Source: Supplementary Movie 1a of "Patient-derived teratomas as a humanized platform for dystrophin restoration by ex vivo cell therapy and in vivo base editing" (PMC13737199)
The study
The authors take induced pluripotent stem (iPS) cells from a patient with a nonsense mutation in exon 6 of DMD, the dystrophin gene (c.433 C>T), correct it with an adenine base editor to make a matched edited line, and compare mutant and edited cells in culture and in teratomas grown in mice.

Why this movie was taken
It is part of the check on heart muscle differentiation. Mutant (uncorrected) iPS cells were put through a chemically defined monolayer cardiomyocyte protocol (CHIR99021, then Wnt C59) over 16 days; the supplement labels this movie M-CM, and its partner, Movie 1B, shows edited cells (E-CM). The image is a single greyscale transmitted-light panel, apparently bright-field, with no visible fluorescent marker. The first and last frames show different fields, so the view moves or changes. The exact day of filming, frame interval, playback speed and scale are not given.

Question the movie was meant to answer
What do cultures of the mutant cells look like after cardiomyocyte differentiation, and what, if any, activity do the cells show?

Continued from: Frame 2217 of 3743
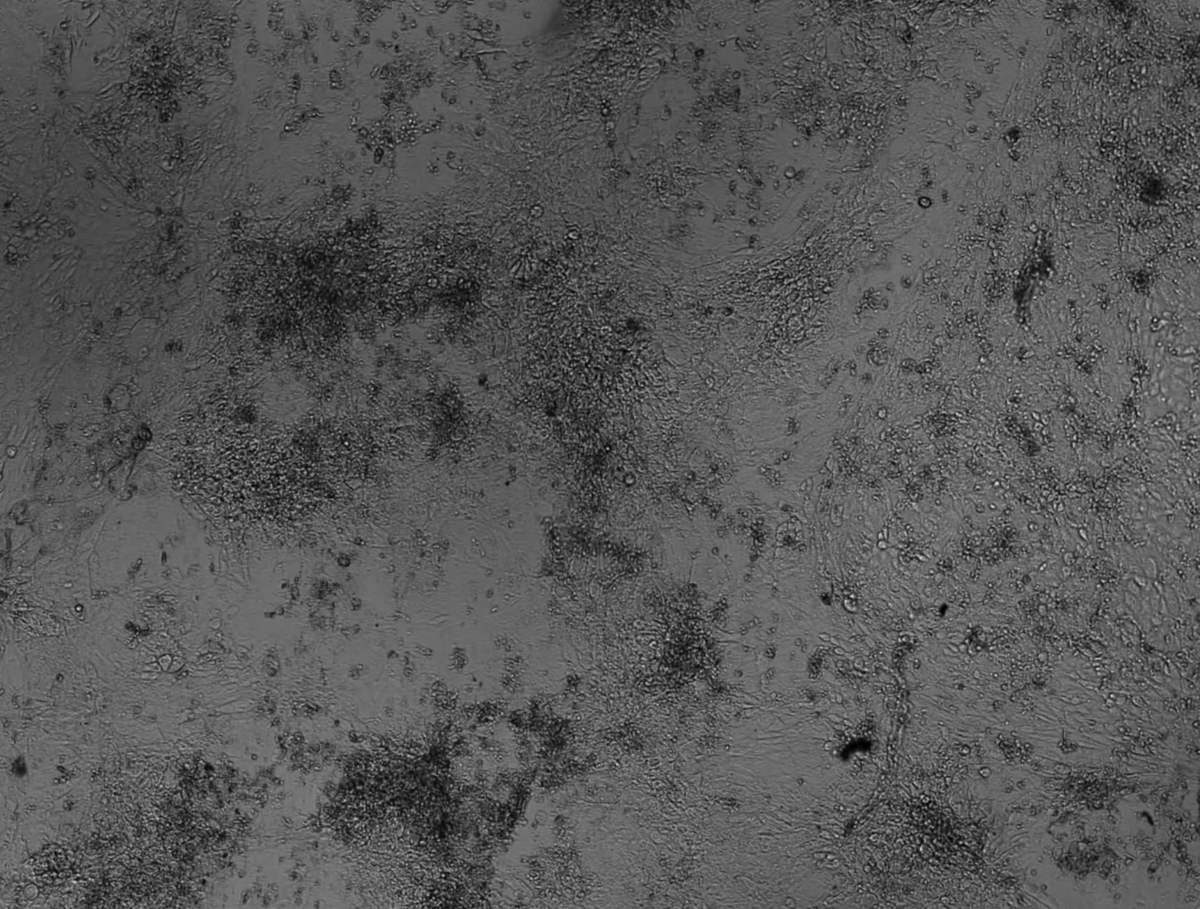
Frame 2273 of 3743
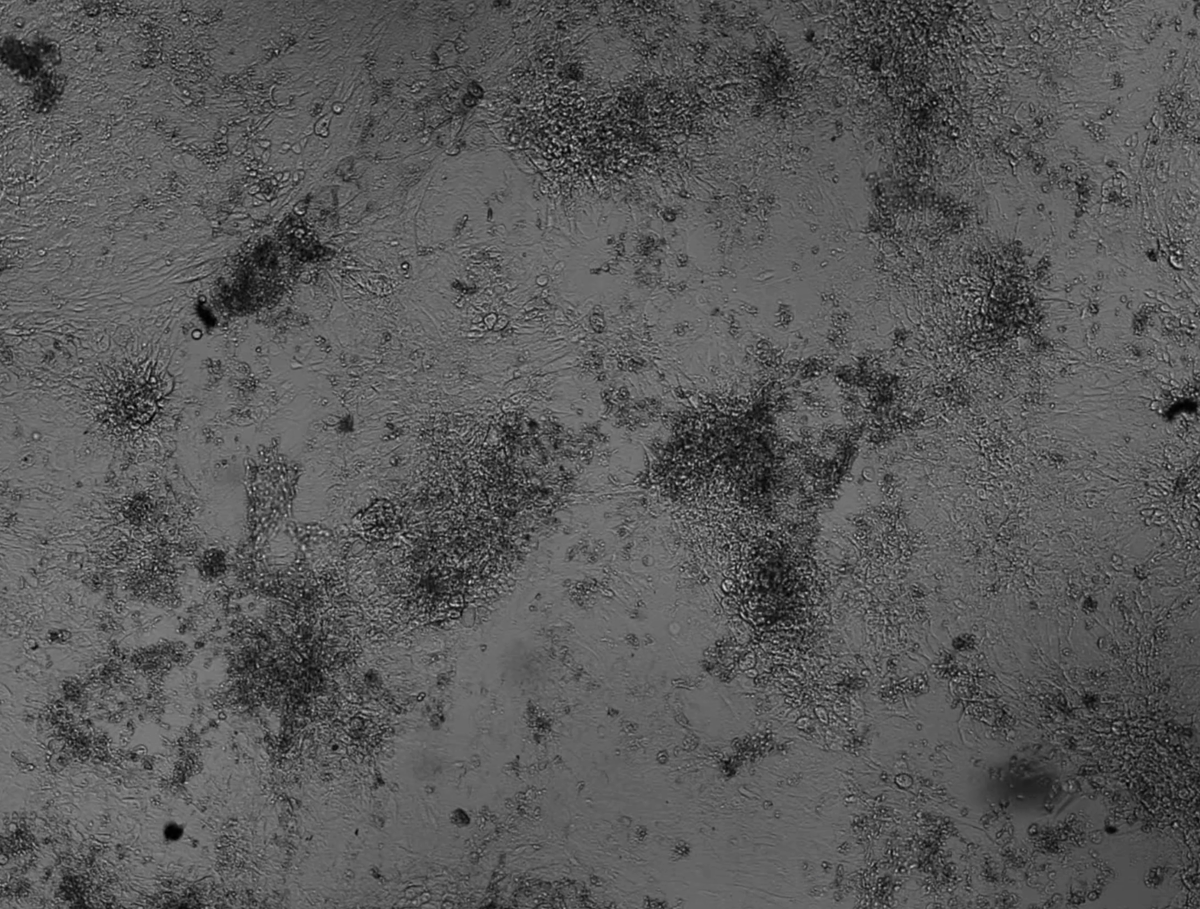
The mutant tissue starts a new beat just as the field comes to rest. While the view moves, thick tissue, flat cells and loose bodies travel together. Once they stop together, the packed patch and branching column of the known beating network are already drawn slightly inward, while the newly exposed masses are only beginning to move. Part of the sharpening comes from the slowing field, but local pull in the thick tissue marks contraction, about 270 to 280 frames after the last beat.

The move also shows how this part of the network is built. The mass around the thin patch continues into a dense lobe, and fine, elongated cells bridge the gap to a second packed mass. By the earlier scale, that gap is roughly 140 µm. Beyond the second mass, rounded cells form an open, lattice-like cord that joins another thick patch. Probably cells adhere and pull the sheet into cords, opening holes between them.

Long parallel cells stream past an isolated dark clump, and others radiate from a small rosette-like node, suggesting anchored, sustained tension. If the beat crosses the bridges, those masses should follow the column.

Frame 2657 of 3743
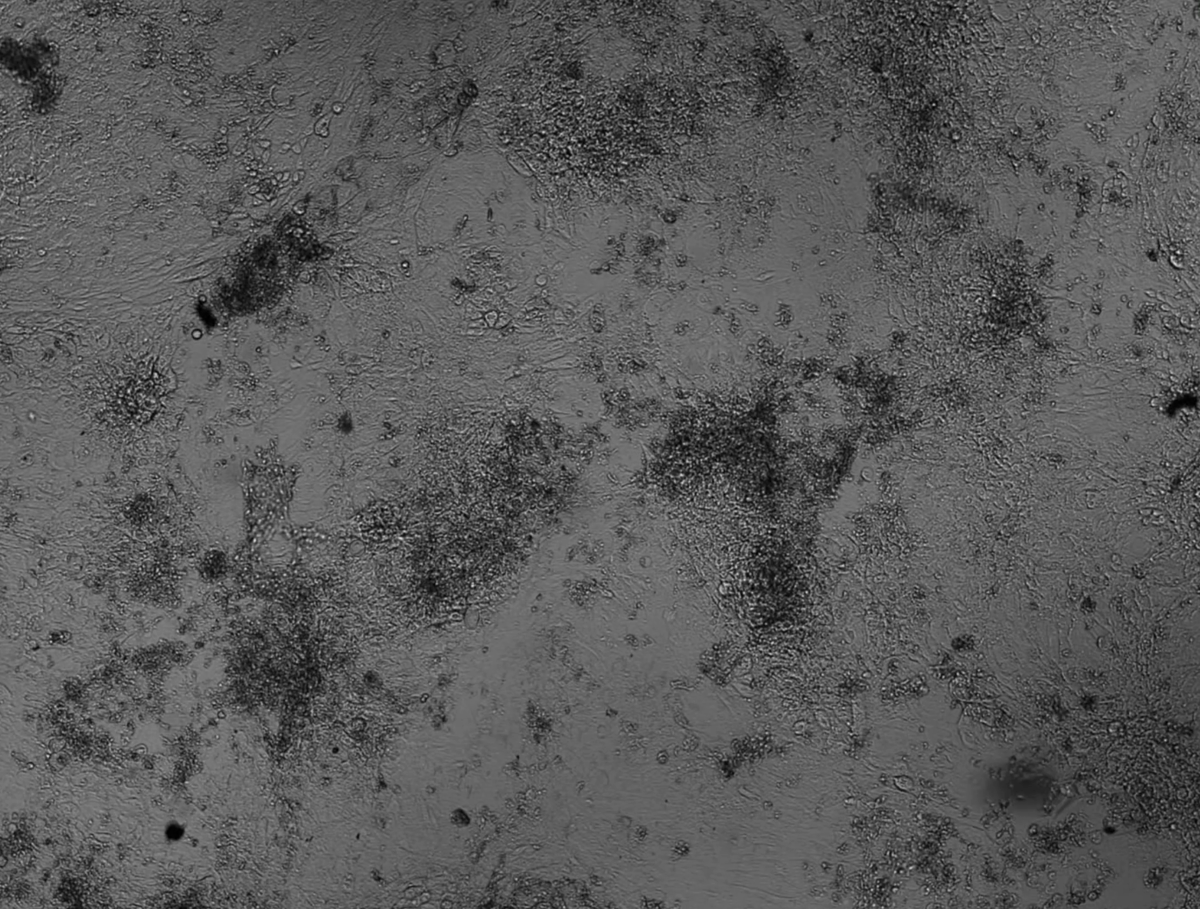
The thick mutant tissue finishes a beat at the start of this interval, then rests. Contraction spreads from the branching column and packed patch into the newly exposed masses: the mass around the thin patch, its dense lobe, the second mass beyond the fine cell bridges and the rosette-like node all pull inward, and the lattice-like cord is drawn along or shortens too. Within about 30 frames they have slipped outward again and their cells look flatter and softer. Loose bodies on the thin sheet stay in place. Opposed sideways movement around each mass rules out a focus change as the cause.

Muscle therefore extends well past the lower network, or at least each of these masses is closely tied to it. Sarcomeres releasing after calcium removal would let shortened, thickened tissue spread in just this way. Since the masses move toward their own cores, local contraction fits better than towing by the column. For more than 350 frames afterward the bridges, cord and radiating cells keep their spacing. That pause is longer than the recent ones, so the rhythm is not strictly regular, if playback is even.

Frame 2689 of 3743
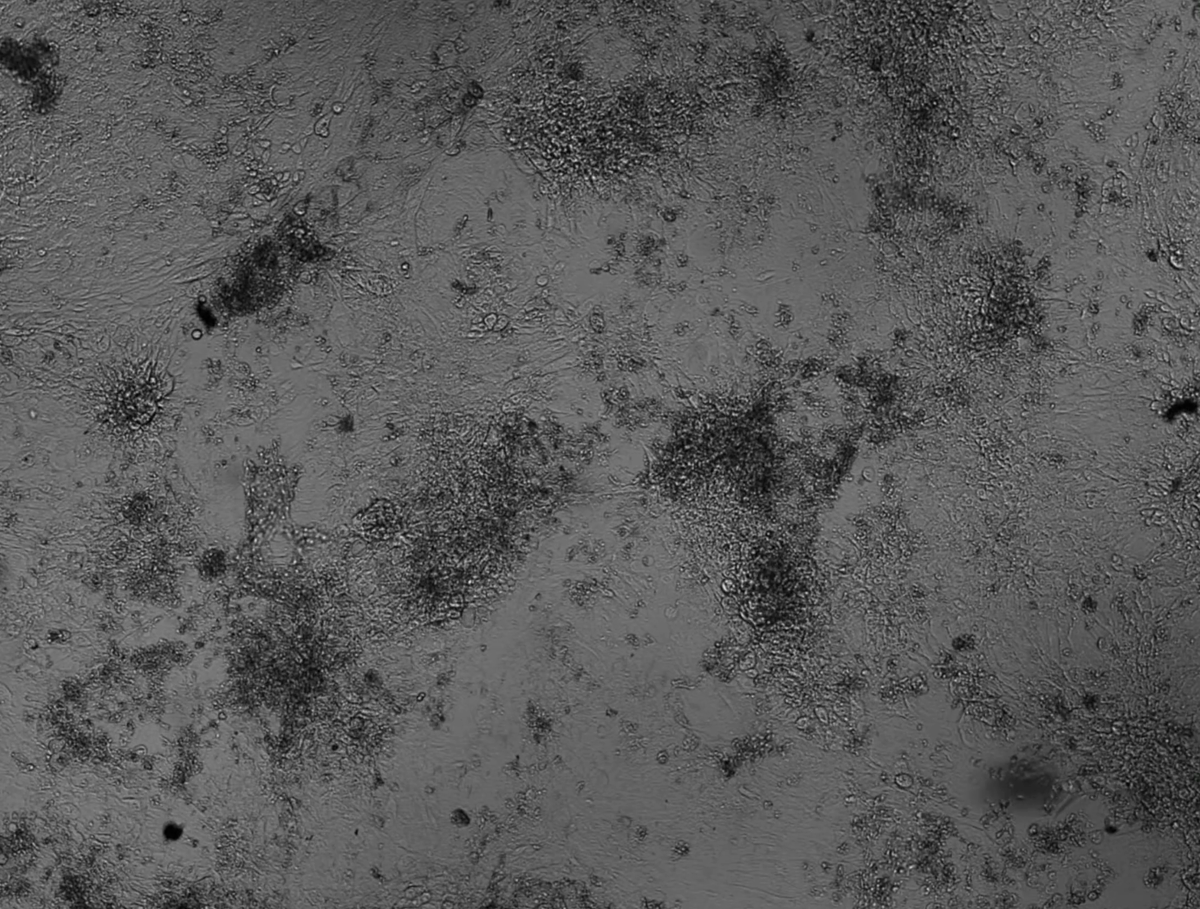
The thick mutant tissue contracts late in this interval, about 410 frames after the previous beat. The packed patch and branching column move first; the mass around the thin patch and its dense lobe follow, then the second mass across the fine cell bridges, with the rosette-like node and lattice-like cord last. Each mass gathers toward its own core by about 4 µm on average, and its cells become rounder and more refractile. Loose bodies on the thin sheet barely change or move, so a focus change or stage shift cannot explain it.

An ordered sequence across separated masses fits excitation travelling outward from the known beating network, with sarcomere shortening following as it arrives. The second mass contracts shortly after its neighbour across a gap of roughly 140 µm, so the bridge probably passes the signal, through cardiomyocytes or through non-muscle cells coupled to them. A mechanical tug crossing the bridges could add to this, but would drag the second mass as a whole instead of shortening it from several sides. Only movement is seen, so voltage and calcium order remain inferred.

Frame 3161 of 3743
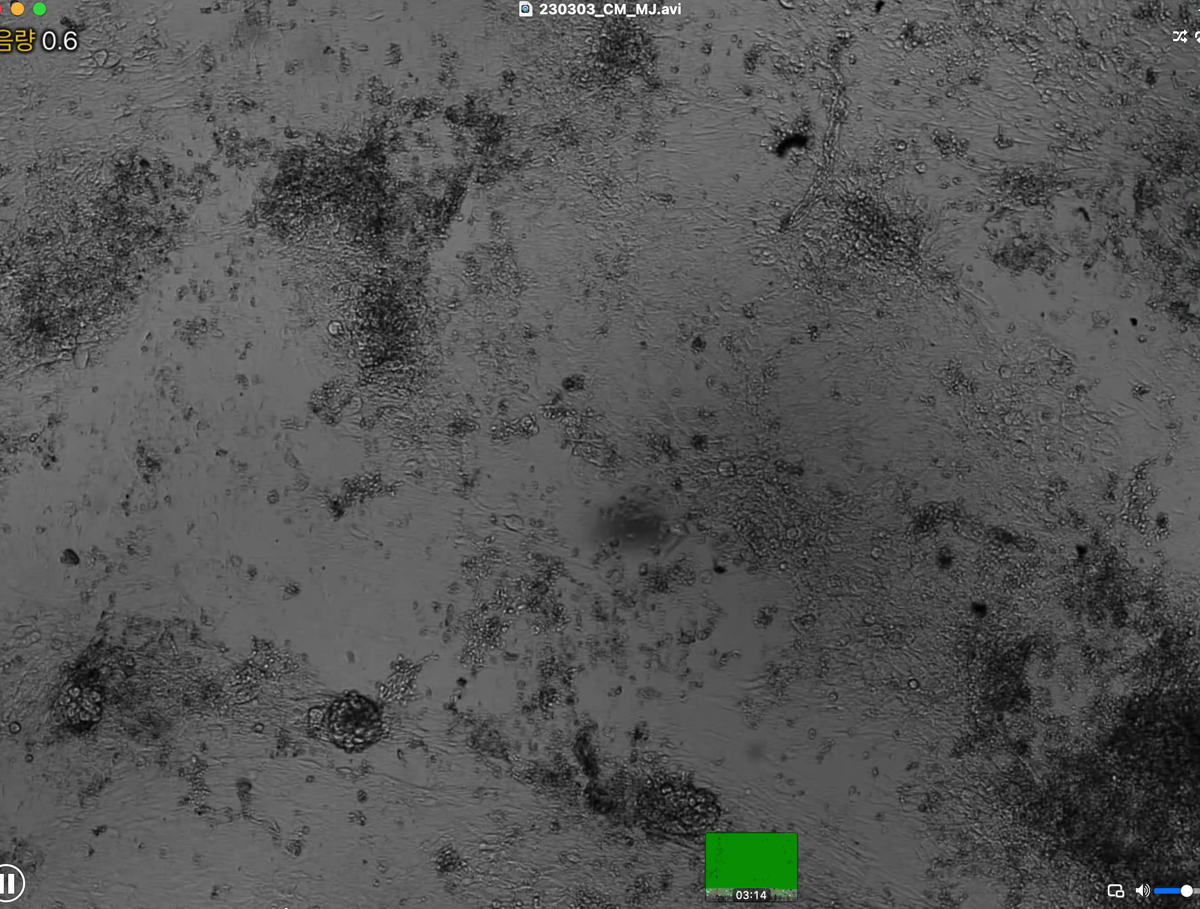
The mutant tissue relaxes, rests and beats once more before the field moves. By about frame 2703 the masses have recoiled, so the last contraction was a true beat. They stay still until about frame 2983, when the same structures contract in the same order: packed patch and branching column first, then the mass around the thin patch, its dense lobe and the second mass, with the rosette-like node and lattice-like cord last. The pull peaks near frame 2997, and the earliest areas are already relaxing while the last are still held. All have recoiled within about 20 frames. This repeated sequence, about 305 frames after the last beat, strongly suggests excitation conducted outward from one side of the network.

The field then moves, carrying thick tissue and loose bodies together. The newly exposed culture contains sharply bounded, rounded clusters of refractile cells, one roughly 100 µm across, with elongated cells streaming past. Beyond lies a very dense mass, and a narrow cord reaches a clump with fanned-out cells. In the compact clusters, cell-cell adhesion and cortical tension probably outweigh spreading on the substrate. They could be cardiac or non-cardiac; shape alone cannot say.

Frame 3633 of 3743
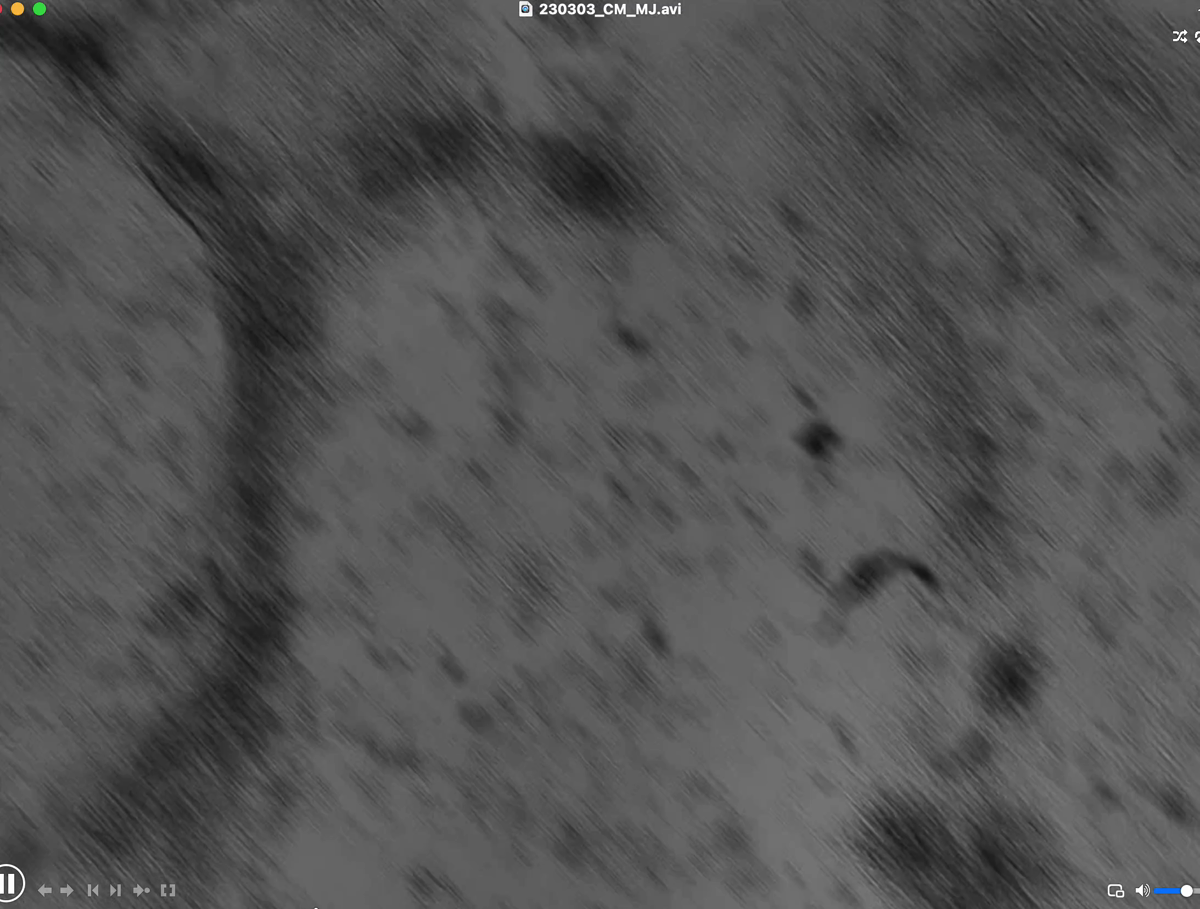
The mutant tissue is caught in another beat during this survey. The field sweeps through several regions and is mostly too mobile or too briefly still to test, but when it pauses near frame 3529 the tissue is contracted: a curved cord of packed cells is squeezed from both sides and the dense node near it is pulled inward. By frame 3543 both have recoiled while loose bodies stay put. The cord, previously known only by its shape, therefore moves as working muscle does.

The survey has also come back to where it began. The dense mass and node that partly enclose a thin patch are the contracting clumps of the first field, and the cord is the onward extension of its upper ridge, meeting the blurred band there. It is roughly 130 µm wide and curves for well over half a millimetre. Its smooth margin suggests sustained tension, with brief beats superimposed.

Elsewhere, isolated, sharply bounded aggregates up to about 200 µm long sit on a thinner sheet and probably hold many cell layers. They do not move during a short still pause, too brief to call them non-beating.

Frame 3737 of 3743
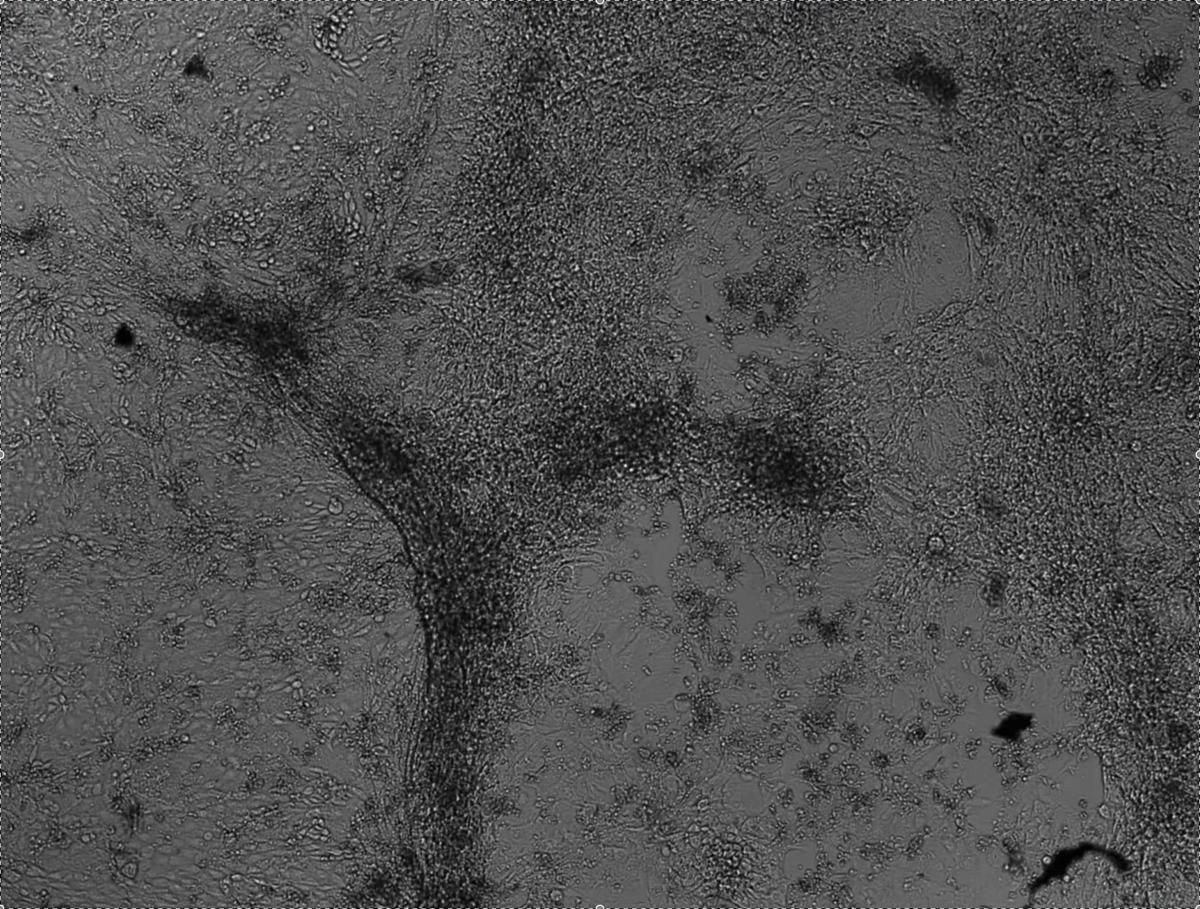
The mutant tissue relaxes from one last beat as the field stops, then stays quiet to the end. When the view settles near frame 3662, cells along the curved cord are still drawn toward it and the two dense nodes it branches toward are pulled inward; by about frame 3683 all have slipped back while loose bodies hold still. This beat follows the previous visible one by only about 130 frames, less than half the usual gap, so firing has either quickened or become irregular, if playback is even.

Now in focus, the cord has elongated cells along its margins and a core packed with rounded, refractile cells whose alignment I cannot resolve. Steady actomyosin tension in that outer layer probably smooths the concave margin, which non-muscle cells can provide, while muscle in the cord or its branches supplies the twitch.

Overall, repeated, reversible beats throughout the connected thick tissue show that contractile cardiomyocytes form and act together despite the mutation. No tearing is obvious, but beats per minute, force and membrane fragility remain unmeasured, so any dystrophin effect needs comparison with edited cells and functional assays.

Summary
Patient iPS cells carrying the DMD exon 6 stop codon have formed a patchy network of thick ridges, clumps and cords, separated by thinner sheet with many rounded, probably dead or loose cells. The thick tissue beats repeatedly. Twelve beats are visible, peaking near frames 127, 470, 764, 1160, 1443, 1716, 2003, 2280, 2692 and 2997, with two more caught relaxing near 3533 and 3662. Each draws the tissue inward by about 3–4 µm, up to about 10 µm at dense clumps, and recoils; the movement lasts roughly 30–40 frames. Loose bodies stay put. Up to frame 2997 successive visible beats are about 270–410 frames apart, with stillness between them, so the tissue is at rest about nine-tenths of the time. Beats in the same field repeat almost exactly. Calcium-triggered sarcomere shortening and elastic recoil best explain this, although neither calcium nor sarcomeres were imaged. Beats could be hidden while the field moved (for example 841–932, 1072–1107, 2097–2137 and much of 3060–3670). Strands and attachments showed no visible tearing.

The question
The movie answers clearly that mutant cultures form spontaneously beating tissue, uneven in structure, with dense multilayered areas beside flat, elongated and rounded cells. Beating occurs in the first field, the lower network, the masses beyond it and the curved cord, and areas seen together fire within about ten frames of each other. Without markers, cardiomyocyte identity is inferred from contraction, and purity is unknown. Rate per minute and force cannot be given, because the frame interval is not stated. In other work, cardiomyocytes from Duchenne patients fired more slowly than controls (PMC6378185), but this movie cannot test that. One caution concerns the comparison: the partner movie, labelled as edited cells, opens on the same curved cord, nodes and debris that end this one. As filed, the pair may therefore show one dish, and should not be used to compare genotypes until the labels are checked.

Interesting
1. Beats spread in a fixed order. The small node with fanned cells leads the lower network (1443, 1716, 2003), and the packed patch and column lead the masses beyond (2692, 2997), with the rosette-like node and lattice-like cord among the last. This suggests one pacemaker area and a conducted wave; confidence is fairly high for the order, moderate for a single source. Voltage or calcium mapping would locate it.

2. The second mass contracts just after its neighbour across a gap of roughly 140 µm spanned by fine cells (2689, 2997). The bridge could be cardiac, or non-muscle cells relaying excitation, as fibroblasts do over up to about 300 µm in rat cultures (PMC12909674). Mechanical pull may contribute. Cutting the bridges, with connexin 43 and cardiac troponin T staining, would test it.

3. The beat interval varies: about 270–290 frames in the lower network, about 400 twice, and about 130 between the last two visible beats. This could be irregular pacing, a change in rate or uneven playback; confidence in a biological cause is low. Timed recordings of verified mutant and edited cultures would show whether beat variability depends on dystrophin.

